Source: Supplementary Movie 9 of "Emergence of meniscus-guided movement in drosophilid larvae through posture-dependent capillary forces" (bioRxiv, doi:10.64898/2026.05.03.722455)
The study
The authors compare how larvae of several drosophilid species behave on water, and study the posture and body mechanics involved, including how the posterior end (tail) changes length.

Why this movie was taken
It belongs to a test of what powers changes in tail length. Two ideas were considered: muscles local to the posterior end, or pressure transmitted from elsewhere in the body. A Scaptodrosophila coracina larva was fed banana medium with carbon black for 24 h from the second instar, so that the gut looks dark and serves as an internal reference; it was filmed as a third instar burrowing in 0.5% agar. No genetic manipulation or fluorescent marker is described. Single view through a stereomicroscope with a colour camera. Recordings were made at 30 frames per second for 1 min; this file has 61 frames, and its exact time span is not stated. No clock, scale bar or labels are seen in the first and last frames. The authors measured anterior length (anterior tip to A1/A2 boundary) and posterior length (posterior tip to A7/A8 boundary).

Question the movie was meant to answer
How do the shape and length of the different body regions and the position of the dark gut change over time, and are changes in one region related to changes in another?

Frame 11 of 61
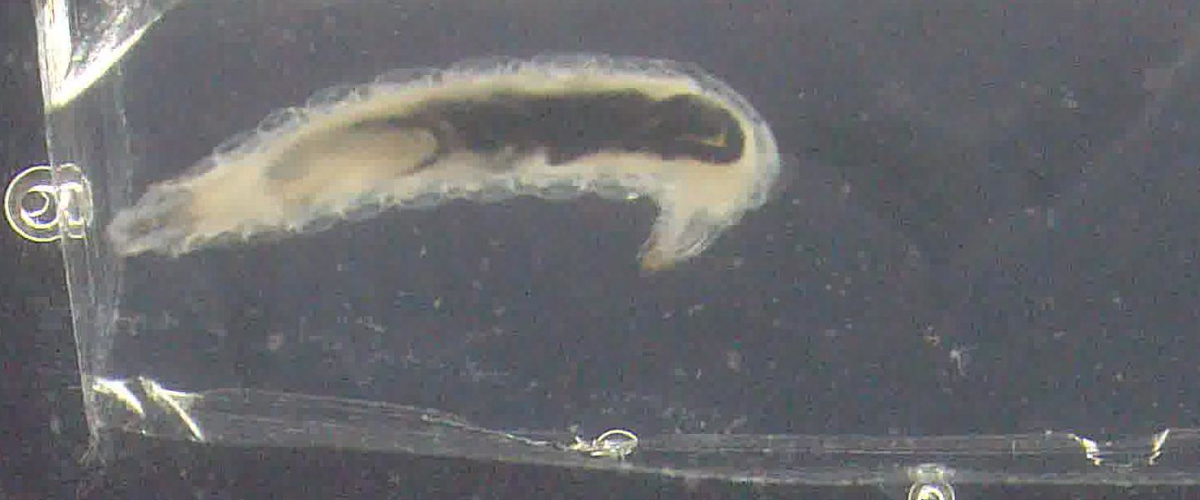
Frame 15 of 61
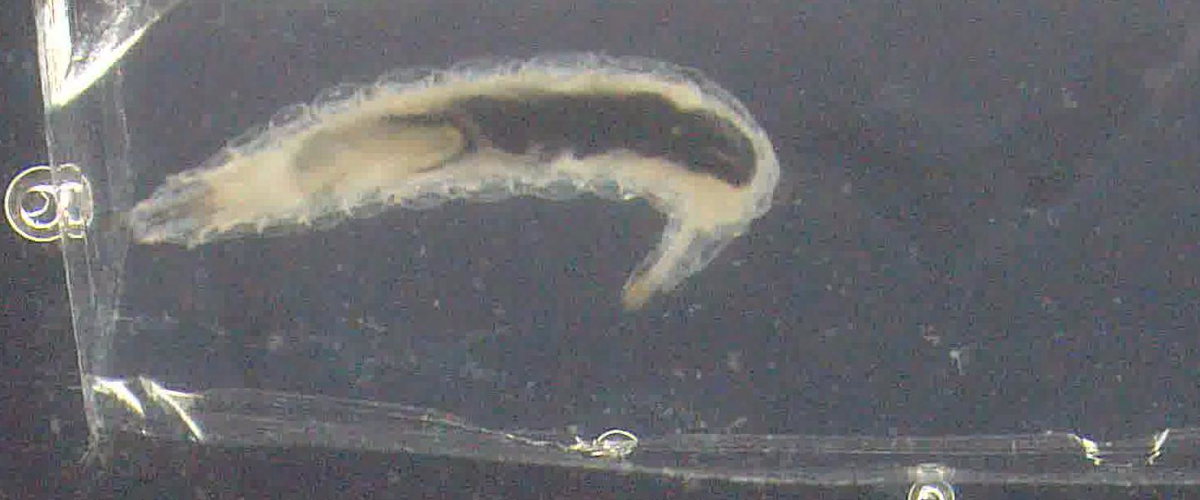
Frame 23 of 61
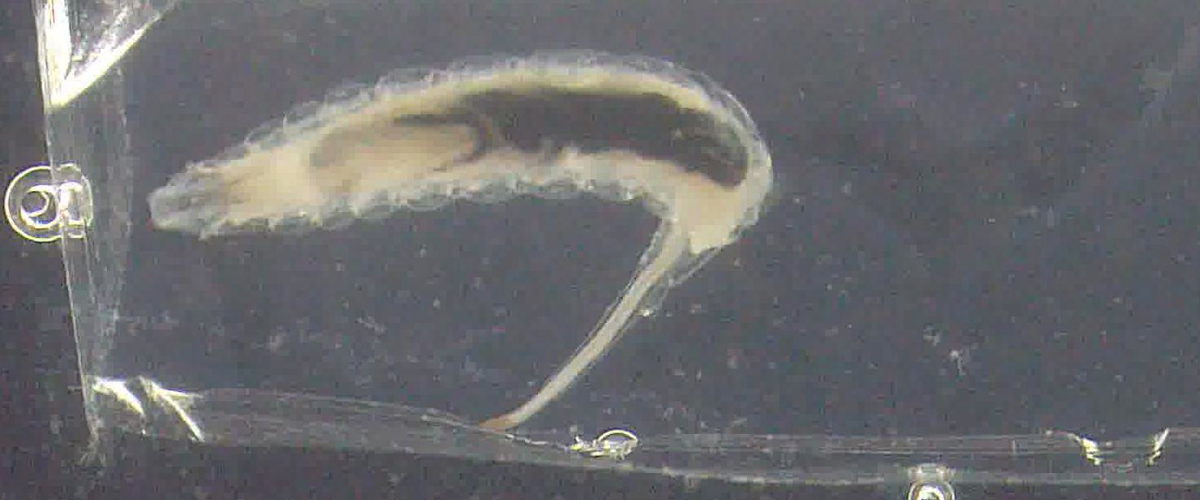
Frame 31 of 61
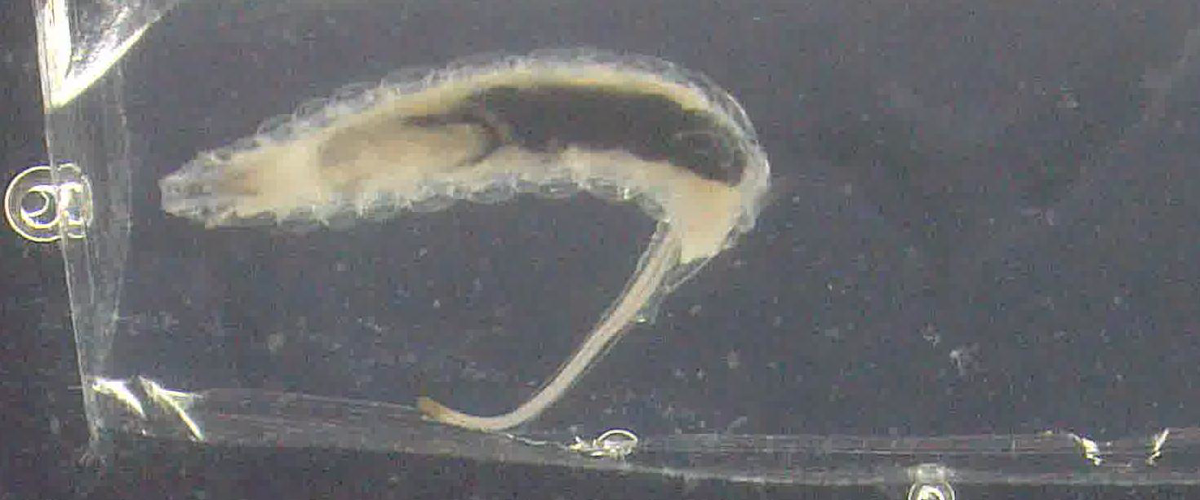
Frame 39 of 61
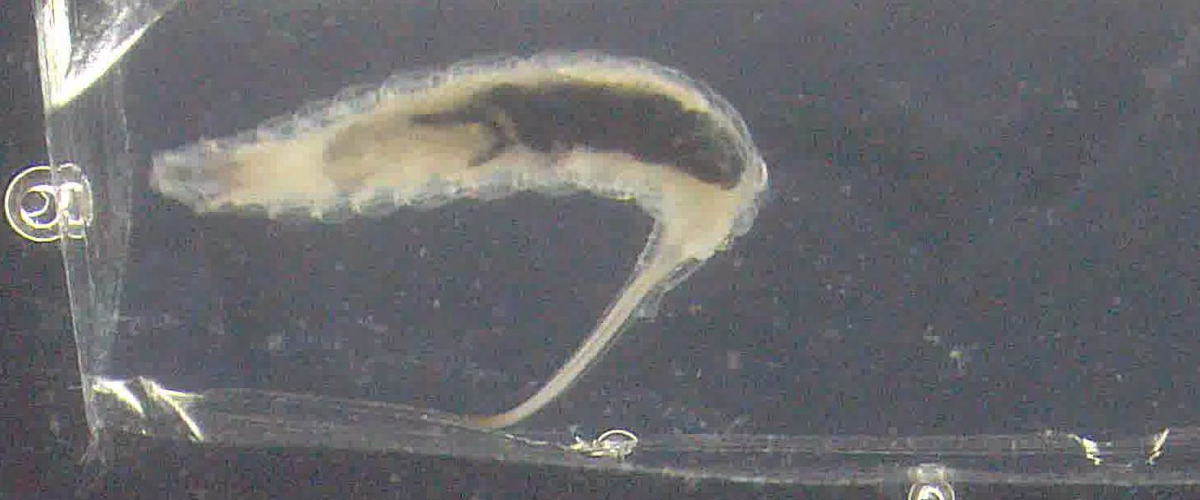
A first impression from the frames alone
Tail extends in two stages: the proximal sleeve is set early, and later growth and first shortening occur distal to it. From frame 18 to 37 the bead at the sleeve edge creeps only slightly tipward while the whole tail lengthens by well over half, and the pale core keeps its width. When retraction starts (37-40), the tip comes in a long way while the sleeve edge moves little. The distal part is therefore last out and first in, like a telescope with at least two stages rather than a uniformly inflated or stretched tube. This suggests that terminal segments differ in compliance or in retractor tone. The bead acts as a natural cuticle landmark that the notes did not use. A sleeve edge is left behind in a similar place during the second extension (50-61), so the pattern probably repeats.

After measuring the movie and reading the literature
Larval tail lengthens in stages, not evenly
In three tail extensions by two fly larvae, the base of the breathing tail settled early and most later lengthening came from further out; in one larva a sleeve rim there advanced at about half the speed of the tip, as expected if folded cuticle unrolls rather than stretching evenly.

A Scaptodrosophila coracina larva can push out its spiracle-bearing tail and snatch it back. The first reader noticed that a clear sleeve with a bright bead seems to stay put while the tip travels on. It does, in 3 of 3 extensions from two larvae. In Movie 9 the camera does not drift. From frame 18 to 37 the bead moves about 20 px while the tail beyond it grows from about 125 to 282 px and the sleeve behind it from 104 to 124 px. The next extension repeats this. In the one retraction measured, the outer tail loses 41% of its length in three frames while the sleeve loses about 1%; the sleeve shortens afterwards. The retraction that opens the movie was too blurred to measure. These arcs are hand-digitised.

Movie 8, a second larva filmed closer, shows a similar bead that has done 90% of its travel by frame 36, against frame 60 for the tip. It also shows a second rim that begins right behind the spiracles and is gradually left behind. From frame 18 to 60 the rim advances 0.49 px per pixel of tip advance, as an inextensible, inward-folded sleeve should when it unrolls. Two marks on the sleeve behind the rim barely spread: one 33.5 px past the bead is at 36 px 36 frames later, while bead-to-rim distance more than doubles.

Some results pull the other way. The ratio falls from 0.55 to 0.36, though the tracker lags the visible rim after frame 50. The same mark crept 5 px earlier, and another line behind the rim travels with it. One apparent mark was agar debris and was discarded. No mark on the shaft beyond the rim was tested. The rolling fold is therefore likely but rests on one animal; some distal stretch is allowed.

The proposed cause, different compliance or retractor tone between segments, is untested: fold geometry alone could set the order, and nothing here measures force or muscle.

The paper already concludes, from dye painted on contracted larvae, that a fold near the spiracles opens rather than the tail stretching evenly, and draws that fold. Its tails were pulled with forceps, and its movie analysis plots only total posterior length. The order of deployment and the rim speed were not found there or in the searches. This is a modest kinematic extension of the authors' mechanism to voluntary movement. Marked cuticle in freely moving larvae would settle it.

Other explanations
(1) Uniform elastic stretch of the whole tail: contradicted in 3 of 3 extensions, and by the mark at bead+36 (predicted about +18 px after frame 36, seen -0.5). Under 0.05. (2) Graded stretch with softer distal cuticle, alone or combined with unfolding: fits bead against tip and the falling ratio; fits the near-stationary mark and the stepped rim poorly. About 0.3. (3) Agar debris: the bead moves with the larva and a similar one occurs in a second larva; under 0.03 for the bead. One kymograph line WAS debris and was dropped. (4) Bending or out-of-plane tilt: may alter Movie 9 arcs after the tip meets the boundary near frame 21, but Movie 8's tail is nearly straight; under 0.05 as sole cause. (5) Segment-specific muscle control of the order: cannot be judged.

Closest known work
Nearest opened: the source preprint 10.64898/2026.05.03.722455, the same fold shown before and after manual pulling. Left as new: order along the tail in voluntary extension (3 events, 2 larvae), one distal-first retraction, and rim speed in one larva. PMC5584988 (passages opened): Drosophila larvae snorkel with posterior spiracles in agarose; nothing on tail deployment in the passages read. Not opened, abstracts in search only: PMC10971136 (moth ovipositor cuticle, 'turtleneck-like folding and unfolding'; different organ), PMC7805729 and PMC12811027 (everting robots; similar pressure-driven deployment, engineered), PMC11634967 (Drosophila wing unfolding with expansion; one-time event). The telescopic siphon of rat-tailed maggots is recalled general knowledge; searches gave no paper measuring its stages.

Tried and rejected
Automatic orange-tip segmentation in Movie 9 was unreliable (compression blocks, merging with the agar border), so arcs were digitised by hand. A segmentation script failed on a library argument. A Movie 8 line near bead+44 px first looked like a stationary cuticle mark; sampling empty agar along the same path showed debris. The ridge follower jumped between lines, so only the +10 and +36 ridges are used. The rim template lags the bright rim ridge after about frame 50. A line moving with the rim behind it remains unexplained. Movie 4 not informative. Movie 3 (D. melanogaster) not opened. My first draft called the frame 37-44 withdrawal the first; the movie opens with an earlier, unmeasured one.

